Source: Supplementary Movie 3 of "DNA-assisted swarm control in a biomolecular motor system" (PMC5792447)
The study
The authors work in vitro, without cells. Microtubules polymerised from pig brain tubulin glide, powered by ATP, on glass coated with recombinant human kinesin-1. Short single-stranded DNAs are attached to the microtubules, and the authors test how added linker DNAs, complementary to the attached strands, affect the filaments' behaviour.

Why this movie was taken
Two microtubule types share one surface. Red: flexible microtubules (polymerised with GTP) carrying receptor strands r-DNA1 and r-DNA2. Green: rigid microtubules (polymerised with GMPCPP) carrying r-DNA5 and r-DNA6; the two types also differ in length. Linker l-DNA1 is designed to match the red set and l-DNA5 the green set. The movie's own description does not list the linkers; both were probably present. Single-panel, two-colour epifluorescence at about 25 °C. Scale bar 20 µm; playback is 100 times real speed. No clock is printed, and the frame interval and time since ATP addition are not stated.

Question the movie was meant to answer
How do the red and green microtubules arrange themselves and move on the shared surface, and do the two types affect each other?

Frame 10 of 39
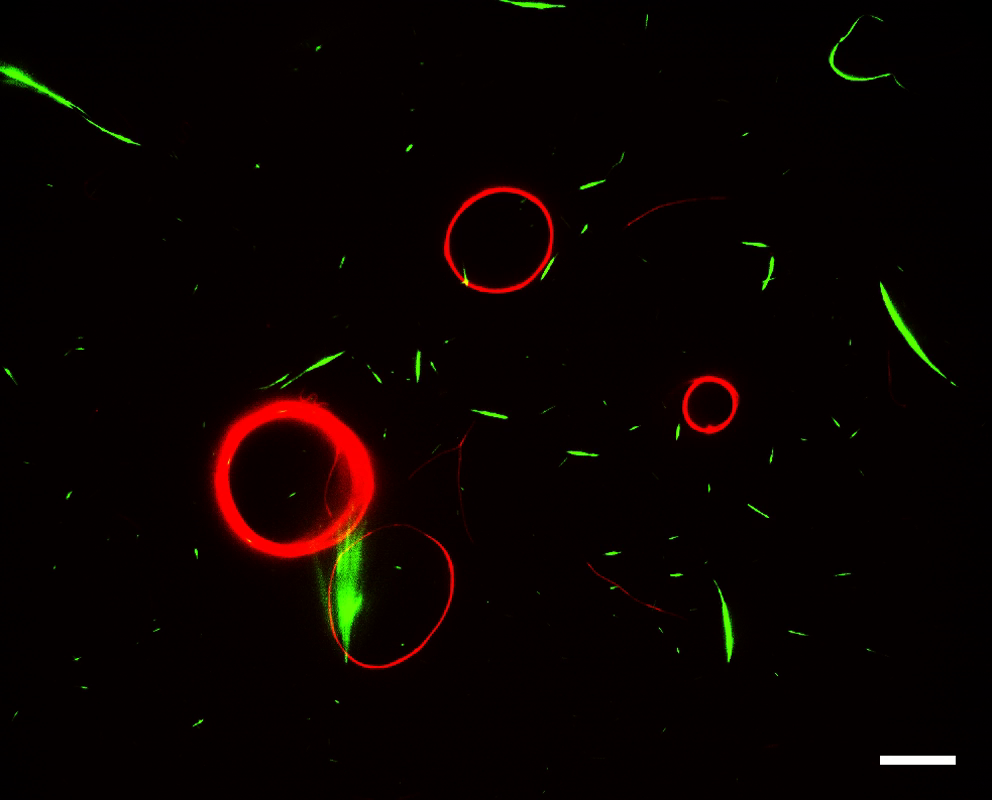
Kinesin-1 motors fixed to the glass use ATP to step toward microtubule plus ends, so each filament is pushed along with its minus end leading. A linker DNA that pairs with the receptor strands on two neighbouring filaments can hold them side by side, making a bundle that many motors drive together. With two orthogonal DNA sets, the experiment asks whether the flexible GTP microtubules and rigid GMPCPP microtubules each assemble only with their own kind, and whether stiffness and length then set the shape and motion of each assembly.

Assembly is already well advanced. The flexible microtubules have mostly gathered into closed rings about 14 to 40 µm across, one of them a thick band that must contain many filaments, plus a thin loop; a few faint strands remain outside, one forked as if filaments were joining or splitting. The rigid microtubules form short, mostly straight, tapered bundles, as stiff filaments that resist bending should, though one is curved into a hook. The two populations are largely separate, consistent with selective DNA pairing. They meet where a large, frayed rigid bundle overlaps the thick ring and the thin loop; its haze suggests part of it is lifted off the surface. Crossing alone does not show binding, and one frame cannot show whether the rings rotate or the bundles glide.

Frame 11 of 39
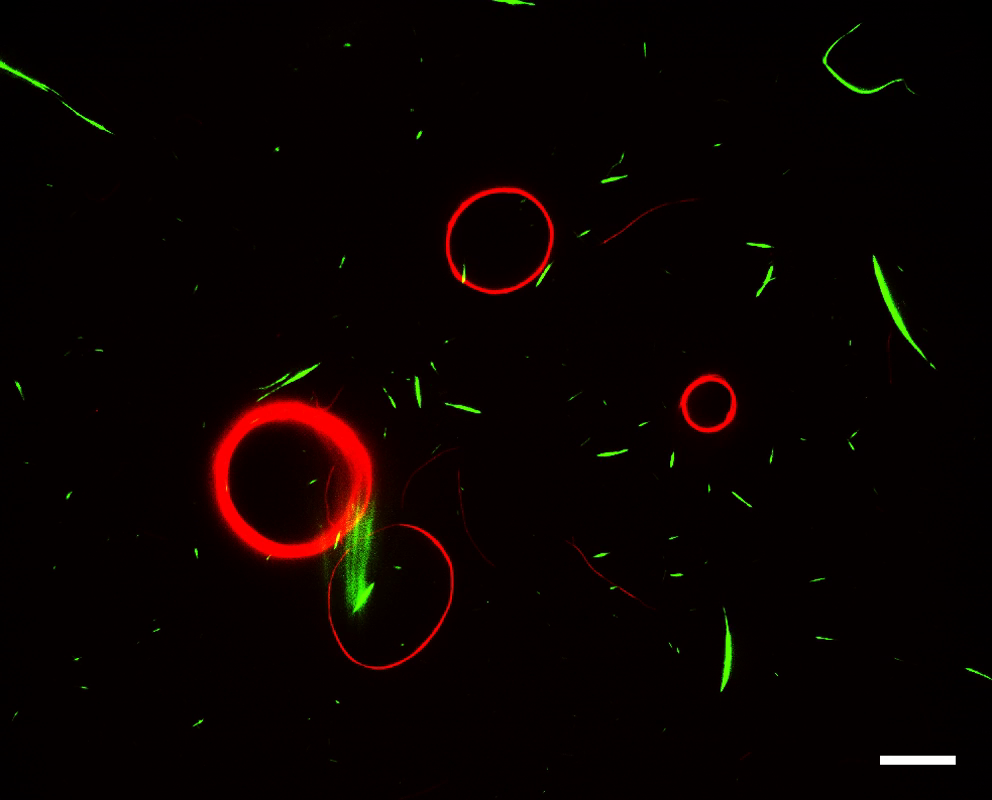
The kinesins are translating the open assemblies while the flexible rings circulate in place. Several rigid bundles advance lengthwise by about 7 µm, some in opposite directions, and the free flexible strands glide a similar distance. Each bundle therefore probably has a net filament polarity, letting its motors push it one way. A ring turns the same propulsion into circulation, and every ring has a marker that shifts counterclockwise by about one gliding step: the thin loop's dim segment, small rigid fragments on the thick ring, the thicker arc of the upper ring and the faint loose end of the smallest. One step only suggests rotation, but all four agree.

The forked flexible strand has parted into two diverging filaments or thin bundles, favouring splitting or simple crossing over joining. The curved rigid bundle bends further into a kinked U, perhaps because its front is slowed while motors behind keep pushing; even stiff bundles can buckle. Against the thick ring, the large rigid aggregate retracts its lower tip and dims, probably moving or lifting partly out of focus. Neither ring visibly follows it, so coupling remains unproven.

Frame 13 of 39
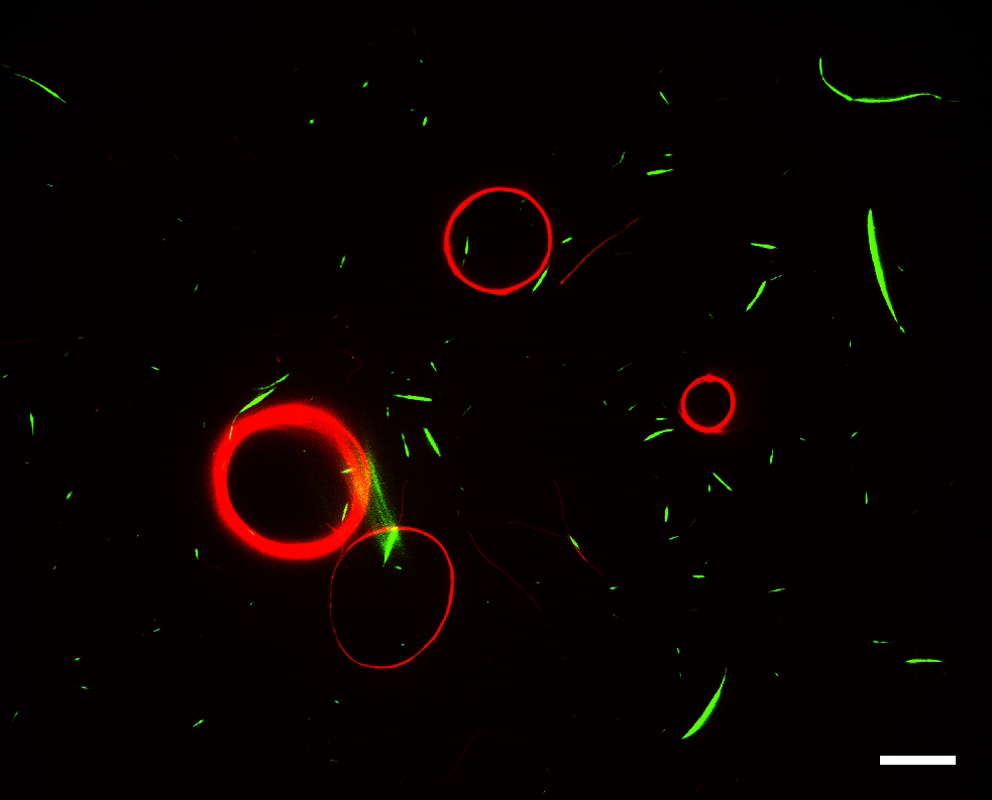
Kinesin continues to drive filaments along their own axes: long rigid bundles and a free flexible strand advance about 12–16 µm, while the rings stay in place. The thin loop's dim segment and the thick ring's rigid fragments shift further counterclockwise by a similar distance, so the rotation is sustained. The largest of the compact rigid bundles, which touches no ring, turns the other way: its heading swings about 30° clockwise as it glides, so a stiff bundle can also hold a curved path.

A faint flexible strand glides up to the thin loop and its visible length outside shortens, so it is probably joining its own kind, though overlap could hide its end. Another flexible bundle splits at its front into two arms, shortening their shared segment; sparse DNA links, or mere overlap, could explain this.

A small rigid bundle moves off the upper ring into its interior without deforming it. Beside the thick ring, another bundle's front bends along the edge, suggesting physical guidance. The large aggregate retreats and swings aside without pulling the rings; the thin loop stays as elongated as before. The U-shaped bundle opens as its tail slides through the bend toward the advancing end, so my earlier front-slowing explanation looks less likely than steering along a curved track.

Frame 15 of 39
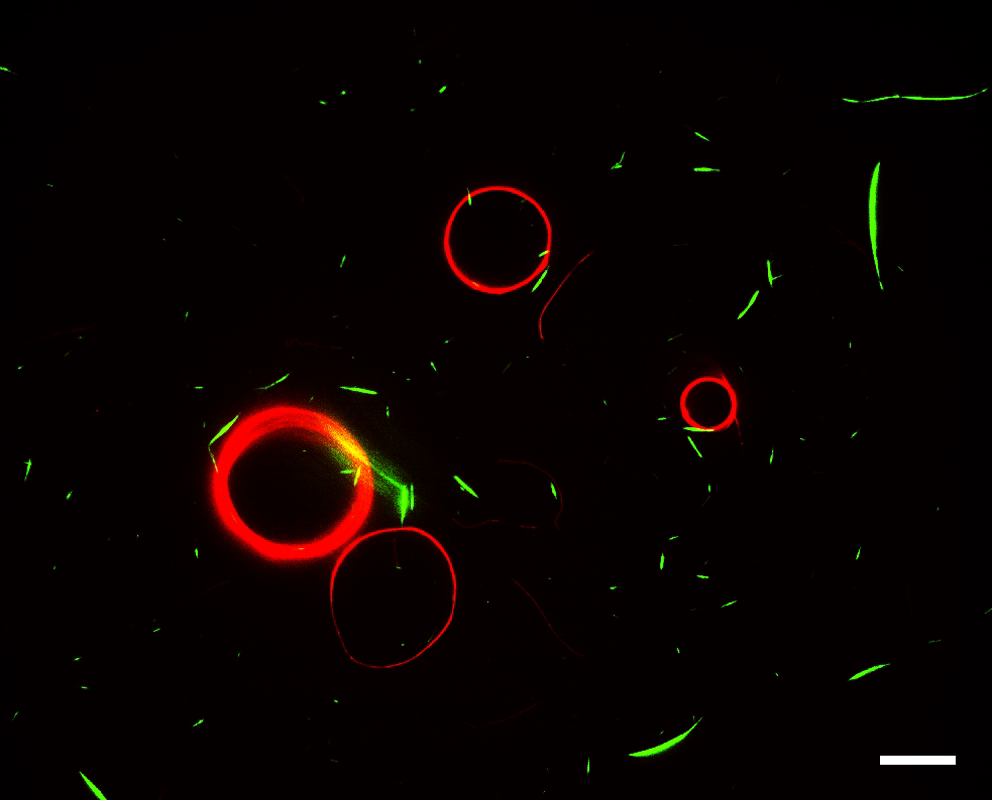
Kinesins keep driving the rigid bundles 12–15 µm lengthwise, while the thick flexible ring turns counterclockwise under those touching it: small rigid fragments on its band move about 14 µm that way. The large rigid aggregate slides its overlap in the same sense, from the ring's side toward its top, and another bundle follows the rim with a kinked front; weak attachment to the turning ring or guidance by its edge could explain both. As the aggregate withdraws its tip from the thin loop, the loop becomes rounder, its long-to-short axis ratio falling from about 1.28 to 1.19. The aggregate may have been holding the loop out of shape, but the timing alone cannot show this. A small rigid bundle gliding from inside the upper ring onto its band leaves it undeformed.

The hooked rigid bundle is now nearly straight, as expected when a stiff assembly leaves a curved path. In contrast, one flexible strand beside the upper ring bends at its front, and the forked bundle's arms have separated, one curling into an open arc. The thin loop's dim segment continues counterclockwise. A short faint strand now inside this loop is probably part of the one I thought had joined it. It is only about 8 µm long, against some 24 µm on approach, so part may have crossed while the rest stayed with the loop.

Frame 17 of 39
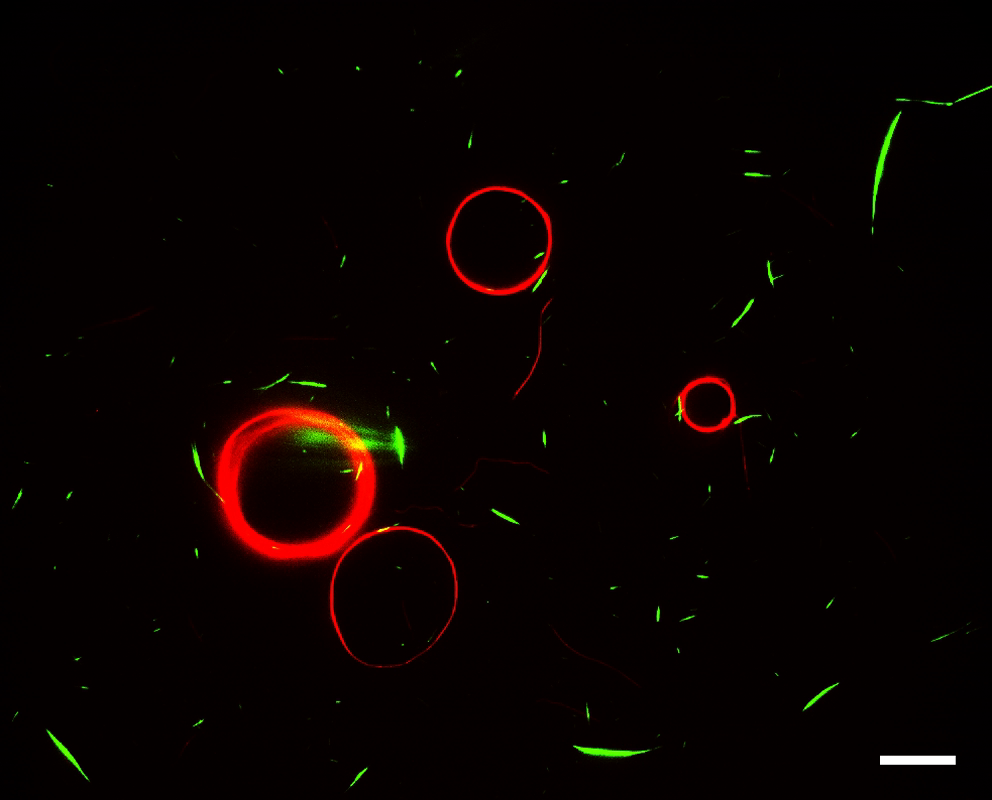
The thick flexible ring keeps rotating: two small rigid pieces on its lower band each travel counterclockwise by about 14 µm, the distance free bundles glide. They are probably carried by the ring, though their own motors could propel them along it. Other rigid pieces overlapping this ring and the upper ring stay put, so they are probably stuck to the glass and bypassed by the turning filaments.

Contact does not always follow rotation. At the smallest ring, two rigid bundles pass along the edge in opposite directions, favouring independent gliding. One bundle turns along the thin loop's top edge. The large aggregate's sharp end moves about 14 µm while its hazy body swings across the ring's interior, suggesting surface motors pull that end and weakening my rim-guidance explanation.

At a joint, two rigid segments sharpen into a kink, suggesting stiff bundles linked by a flexible hinge. A flexible strand lengthens out of the smallest ring, leaving along a tangent in the clockwise sense, while the ring's loose end turns counterclockwise. A strand driven against its neighbours probably has the opposite polarity, which would make lasting side-by-side linking harder.

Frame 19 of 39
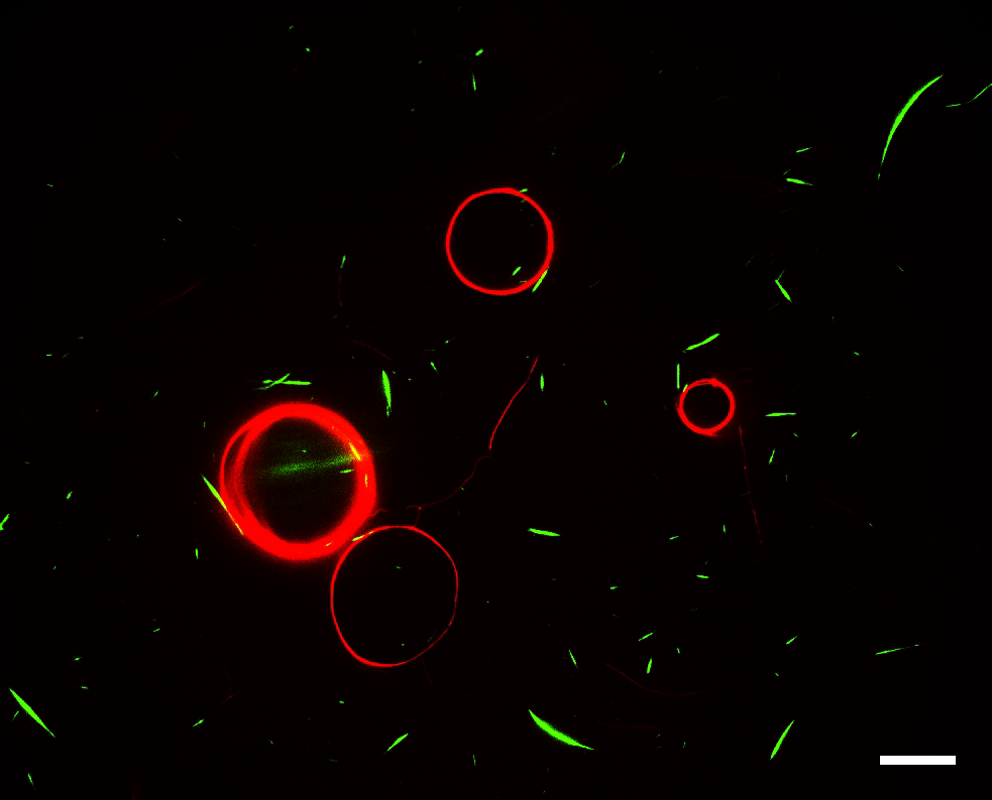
The large rigid aggregate comes apart as kinesins carry its sharp end up and away from the thick ring as a compact bundle, while its hazy remainder stays over the ring's interior. That part is probably above the motors' reach and held near the band, so sparse DNA links, or mere entanglement, apparently yielded to the pull.

On the rotating thick ring, two rigid fragments each travel about 14 µm counterclockwise, one along the bottom and one up the inner side, at matched speeds as if carried together. A neighbouring fragment stays put, and a rigid bundle straightens as it follows the outer edge the same way.

The short flexible strand inside the thin loop crosses and emerges below it, so at least that part was not captured, while the loop's dim segment advances counterclockwise. At the smallest ring, two rigid bundles depart in different directions, supporting independent gliding. Another flexible strand reaches the rear of a fainter one; overlap or joining remains unresolved.

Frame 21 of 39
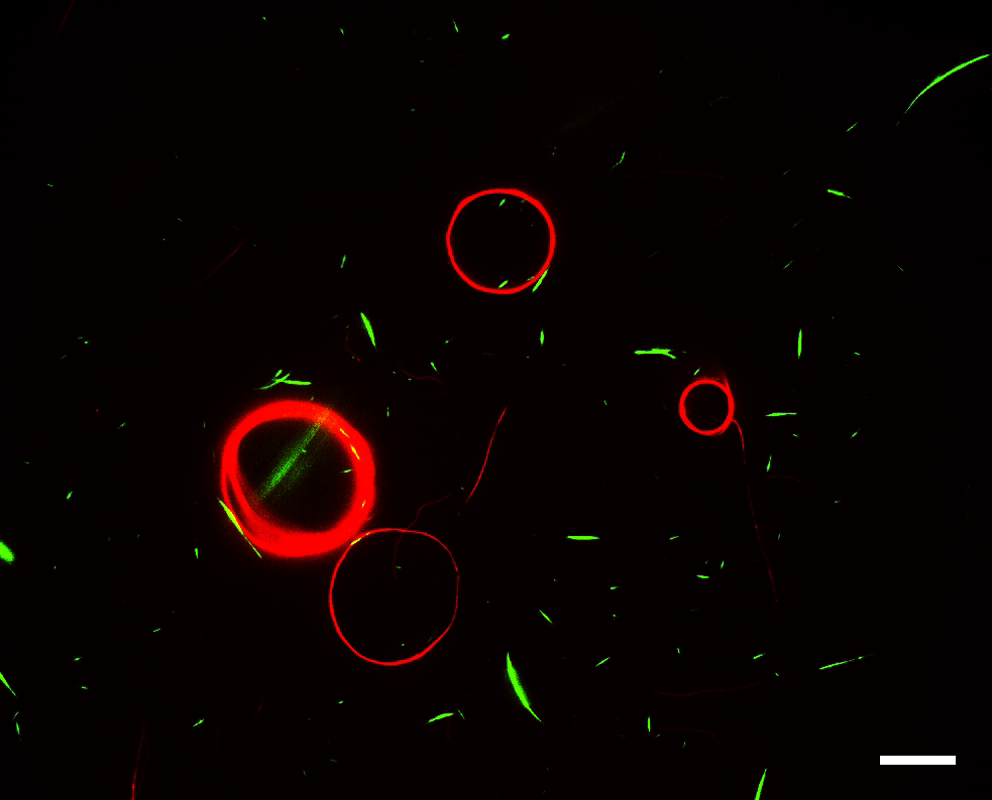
The thick flexible ring carries the hazy rigid remnant with it as it rotates counterclockwise. The gap between the ring's main band and its loosely wound layer shifts from the upper left to the lower left, while the remnant's end tracks the band from the right side to near the top, about 15–17 µm, and its body swings through some 40°. This favours attachment to the turning ring, by unintended DNA contacts or entanglement, over surface motors alone driving the earlier swing.

Near the smallest ring, one rigid bundle runs into another side-on, forming a T, then turns alongside it. This looks like like-type joining, though the DNA link is inferred. The flexible strand trailing tangentially from that ring continues outward, its tip probably more than 10 µm farther along. No matching strand has approached the ring from the other side, so it is more likely peeling off the ring than crossing it, and it does so against the ring's counterclockwise rotation.

The flexible strand behind the fainter one now lags with a clear gap, so they had not joined firmly. The fainter strand crosses into the thin loop without visible capture.

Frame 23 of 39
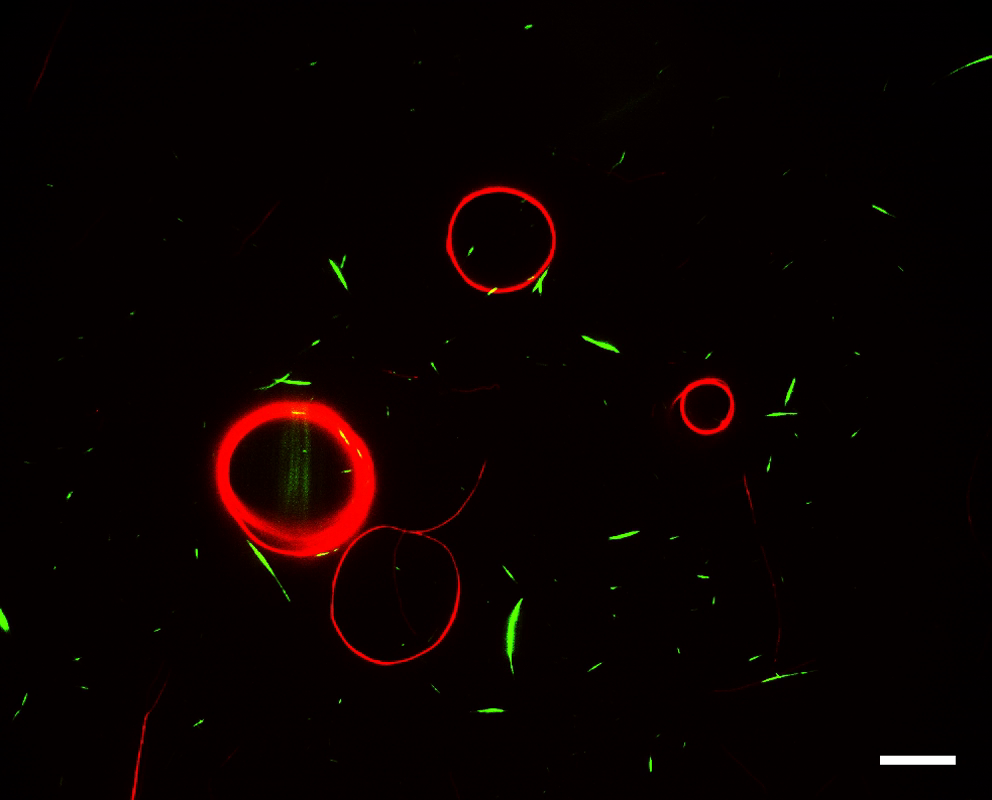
The thin flexible loop appears to be gaining a strand. Kinesins bring a flexible strand down to its top, where the strand bends and merges tangentially with the band, heading counterclockwise like the loop. That geometry allows side-by-side contact, so DNA pairing is probable but unproven. The fainter strand instead meets the loop at a steep angle and keeps crossing the interior, suggesting approach angle influences capture.

The strand trailing from the smallest ring has pulled clear, leaving a widening gap. Some 50 µm slid out at the normal gliding speed, more than the ring's 43 µm circumference, so a strand that had probably been wound round the ring was lost. The ring's loose end keeps turning counterclockwise, from upper right to upper left.

The thick ring keeps turning: a rigid fragment on its band travels about 14 µm to the top and the hazy remnant swings to vertical, while fixed fragments are bypassed. The rigid bundles that formed a T now glide as one straight bundle, strengthening the case for like-type joining.

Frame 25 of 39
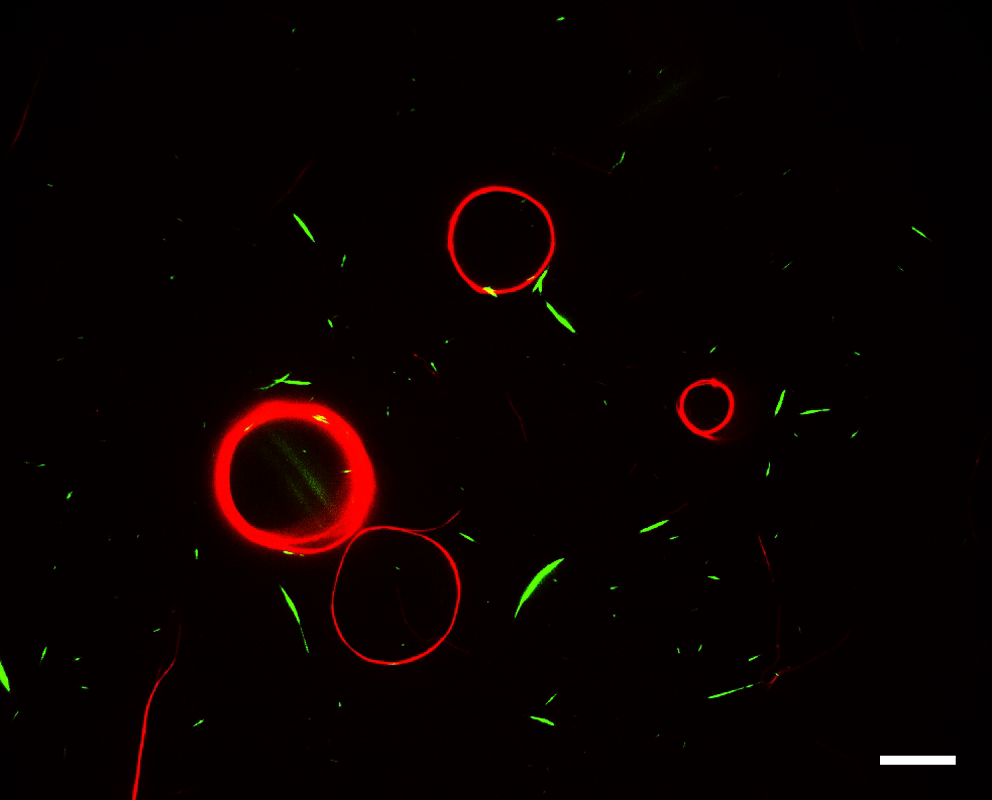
Kinesins continue drawing the flexible strand into the thin loop: its free tail shortens by about 15 µm, a normal glide, while it feeds in tangentially. This strengthens the case for recruitment, with DNA pairing probably holding it. The faint, steeply crossing strand instead emerges from the loop's lower edge, confirming another passage without capture.

The smallest ring keeps rotating after losing its strand; both its loose end and a bright knot on the band turn counterclockwise by about 120°. The thick ring also keeps turning, carrying the hazy remnant through roughly 35°. On its upper band, however, a trailing rigid fragment travels about 14 µm and catches one moving about 8 µm. Earlier matched speeds therefore do not mean that every fragment is firmly carried; some probably slip or use surface motors.

Two rigid bundles beside the smallest ring touch end to side and then separate, so like-type contact does not guarantee joining. A small one turns along the upper ring's band, leaving the ring undeformed.

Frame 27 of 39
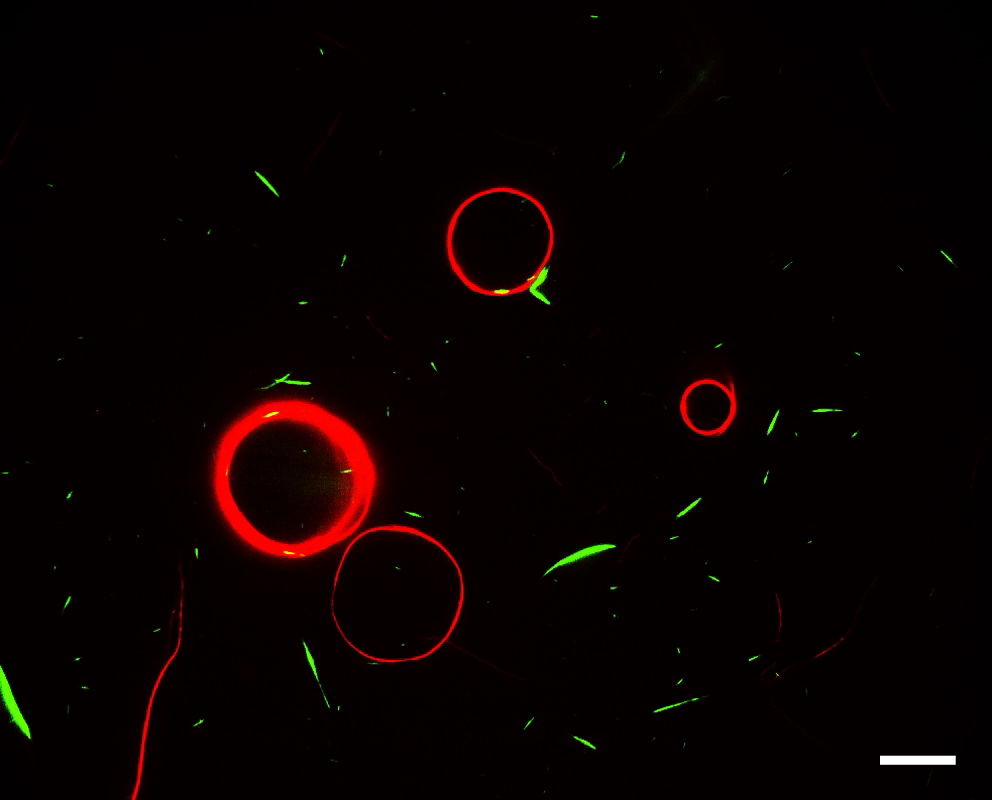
Kinesins drive the flexible rings at a common rim speed, so the small ring turns faster in angle than the large one. The smallest ring's loose end sweeps counterclockwise by about 115°, while the loose-layer gap, hazy rigid remnant and rigid fragments of the thick ring turn by about 40–50°. With radii near 7 and 18 µm, both equal 13–15 µm along the rim, matching free gliding. The remnant also dims, probably because it is tilting out of focus.

The flexible strand's tail has disappeared into the thin loop, completing its apparent recruitment, while the steeply crossing strand continues out below.

Beside the upper ring, a gliding rigid bundle runs into stationary rigid pieces and its front turns sharply alongside them, leaving a V. Rear motors probably keep pushing while a weak joint bends; pairing with the rigid pieces and guidance by the ring's edge are both possible. The flexible ring stays round, so contact still transmits little force.

